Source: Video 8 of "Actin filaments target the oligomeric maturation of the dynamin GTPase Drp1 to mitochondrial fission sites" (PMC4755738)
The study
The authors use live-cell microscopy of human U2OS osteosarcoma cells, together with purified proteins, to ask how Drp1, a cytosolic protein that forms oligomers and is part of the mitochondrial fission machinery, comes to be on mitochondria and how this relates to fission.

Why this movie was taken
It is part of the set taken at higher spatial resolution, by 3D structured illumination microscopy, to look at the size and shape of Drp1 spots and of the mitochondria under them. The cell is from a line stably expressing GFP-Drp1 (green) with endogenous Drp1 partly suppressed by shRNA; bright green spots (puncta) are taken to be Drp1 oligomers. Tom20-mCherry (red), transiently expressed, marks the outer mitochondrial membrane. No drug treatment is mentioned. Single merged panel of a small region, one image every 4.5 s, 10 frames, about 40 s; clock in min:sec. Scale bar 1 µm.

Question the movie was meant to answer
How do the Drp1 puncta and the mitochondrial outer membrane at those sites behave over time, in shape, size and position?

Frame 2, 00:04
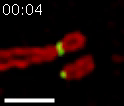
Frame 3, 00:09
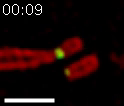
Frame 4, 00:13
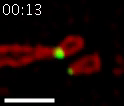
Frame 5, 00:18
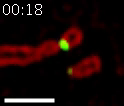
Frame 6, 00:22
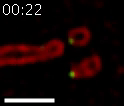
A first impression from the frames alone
Drp1 steps up just before the cut, then almost all of it is lost within one interval. The frames show the assembly compact at 00:09, at least half again brighter by 00:13 and still bright at 00:18. By 00:22, when two closed Tom20 ends are visible, over nine tenths of the signal is gone. The neighbour's Drp1 and Tom20 do not follow this course, so focus alone is a poor explanation. Established: Drp1 oligomers hydrolyse GTP, constrict and disassemble. Inference: a late pulse of recruitment or merging, rather than slow steady growth, may bring the oligomer to a cutting-competent size, and collapse of the scaffold may be tightly coupled to scission. Whether disassembly comes before or after the cut is hidden between frames.

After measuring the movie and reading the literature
Drp1 brightens before one cut, then mostly vanishes
In one fission event a Drp1 spot at a mitochondrial neck got at least 1.6 times brighter and then lost about nine tenths of its visible signal within 4.5 seconds as the mitochondrion split, but the brightening was not seen in two other fissions, and Drp1 spots on mitochondria that did not split showed similarly abrupt losses.

Not tested, and not testable on these files: whether the missing Drp1 lies in another plane, whether it leaves before or after the cut, and whether GTP hydrolysis causes the loss. The test that could be run, whether rise and loss are specific to fission, came out against the first reader's interpretation.

Drp1 is thought to wrap a mitochondrial neck, tighten using GTP and come apart. The first reader saw neck Drp1 brighten before the cut and nearly vanish, and suggested a late recruitment pulse with collapse coupled to scission.

The observation holds for this one event. The neck spot is steady for three frames (12,749, 12,676, 11,898 units), then 18,625 and 18,735; at 00:22 only 1,966 is left on the bulb end. The bright frames clip, so 1.57 times is a minimum; a clipping-aware fit gives 1.6 then 1.9 times. The loss is 88 to 92 percent by method. The neighbouring Drp1 rises at 00:22 and Tom20 falls only 10 to 24 percent, so bleaching or overall dimming does not explain it.

Across movies the late step is seen in 0 of 2 other fissions and the sharp loss in 1 of 2. In Video 7 neck Drp1 is level before the cut, though partly clipped, then falls 77 percent, and the cut end later regains Drp1. In Video 2 Drp1 falls before the cut and both ends keep some. Spots without a cut also lose signal abruptly: 77 percent on an undivided Video 7 tubule, 95 percent in the neighbour here between 00:22 and 00:27, and a collapse with regrowth in Video 2. Abrupt loss does not mark scission. The Methods passages do not say whether the movie is one section, so height remains open for a small moving bulb.

The source paper prints this event in Figure 4-figure supplement 1B, brightening and loss visible, but describes shape and plots diameter, not intensity. It reports merging as growth and residual Drp1 on new ends. The nearest paper, PMC5970238, counted molecules in fission tracks: in 91 of 186, growth to a maximum and disassembly after fission. A 2026 study finds roughly equal splitting onto both ends (PMC13364638), unlike this event.

Conclusion: a real signal change in one event, most likely ordinary maturation followed by substantial Drp1 loss near the cut, partly shaped by clipping and perhaps focus. The general pattern is known; only the abruptness of a single event is left.

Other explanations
1. Focus, height, orientation or SIM reconstruction making most of the change (about 25%). For: the Methods give 1 um stacks of 0.125 um sections, but the passages read do not say whether the movie is one section or a projection; all green collapses at 00:27-00:31 and partly returns at 00:36; the bulb loses 24% of its Tom20 at 00:22. Against: the neighbour brightens at 00:22 and Tom20 outlines stay sharp.
2. Merging of another visible punctum causes the 00:13 rise (about 10%). Against: no visible spot supplies +6,700 units; the only other spot at 00:09 is 2,695 and persists. Sub-threshold or out-of-plane units remain possible.
3. Compaction of a fixed amount of Drp1 (about 5%). Against: the integral, not only the peak, rises 1.6x. Removal of dim pixels by the display could turn some compaction into apparent gain.
4. Bleaching: rejected as the cause of the drop; Tom20 declines gradually and the neighbour rises at 00:22.

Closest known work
PMC5970238 (opened; Sci Rep 2018), the nearest: gene-edited GFP-Drp1 HeLa, 1 s frames, calibrated molecule number; in 91 of 186 fission tracks Drp1 assembled to a maximum at 3 +/- 1 molecules/s and disassembled after fission; some others showed no clear recruitment. Same: rise, fission, fall, and heterogeneity. Differs: steady rise over tens of seconds in its example, against a step within 4.5 s here. Left as new: only the abruptness of one event.
PMC13364638 (opened; Nat Cell Biol 2026): SIM intensity at and after fission; the oligomer splits into roughly equal halves. Differs: little net loss, against about 90% here.
PMC7479153 (opened): GFP-Drp1 resists GTP-driven disassembly; tagged kinetics need caution, and fast loss is not what it predicts.
PMC6286342 (opened): purified Drp1 scaffolds on tubes stay intact or split after fission; in vitro.

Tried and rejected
Bleaching, shared dimming at 00:22 and merging of a visible punctum were tested and rejected as main causes. The first reader's focus argument is weaker than claimed: the neighbour does not share the 00:22 loss but has its own 95% loss one frame later along with the rest of the green. Order of collapse and scission cannot be tested at 4.5 s, nor the missing plane without stacks. Video 2 sums are threshold-segmented and clipped in bright frames, so only their direction is used.

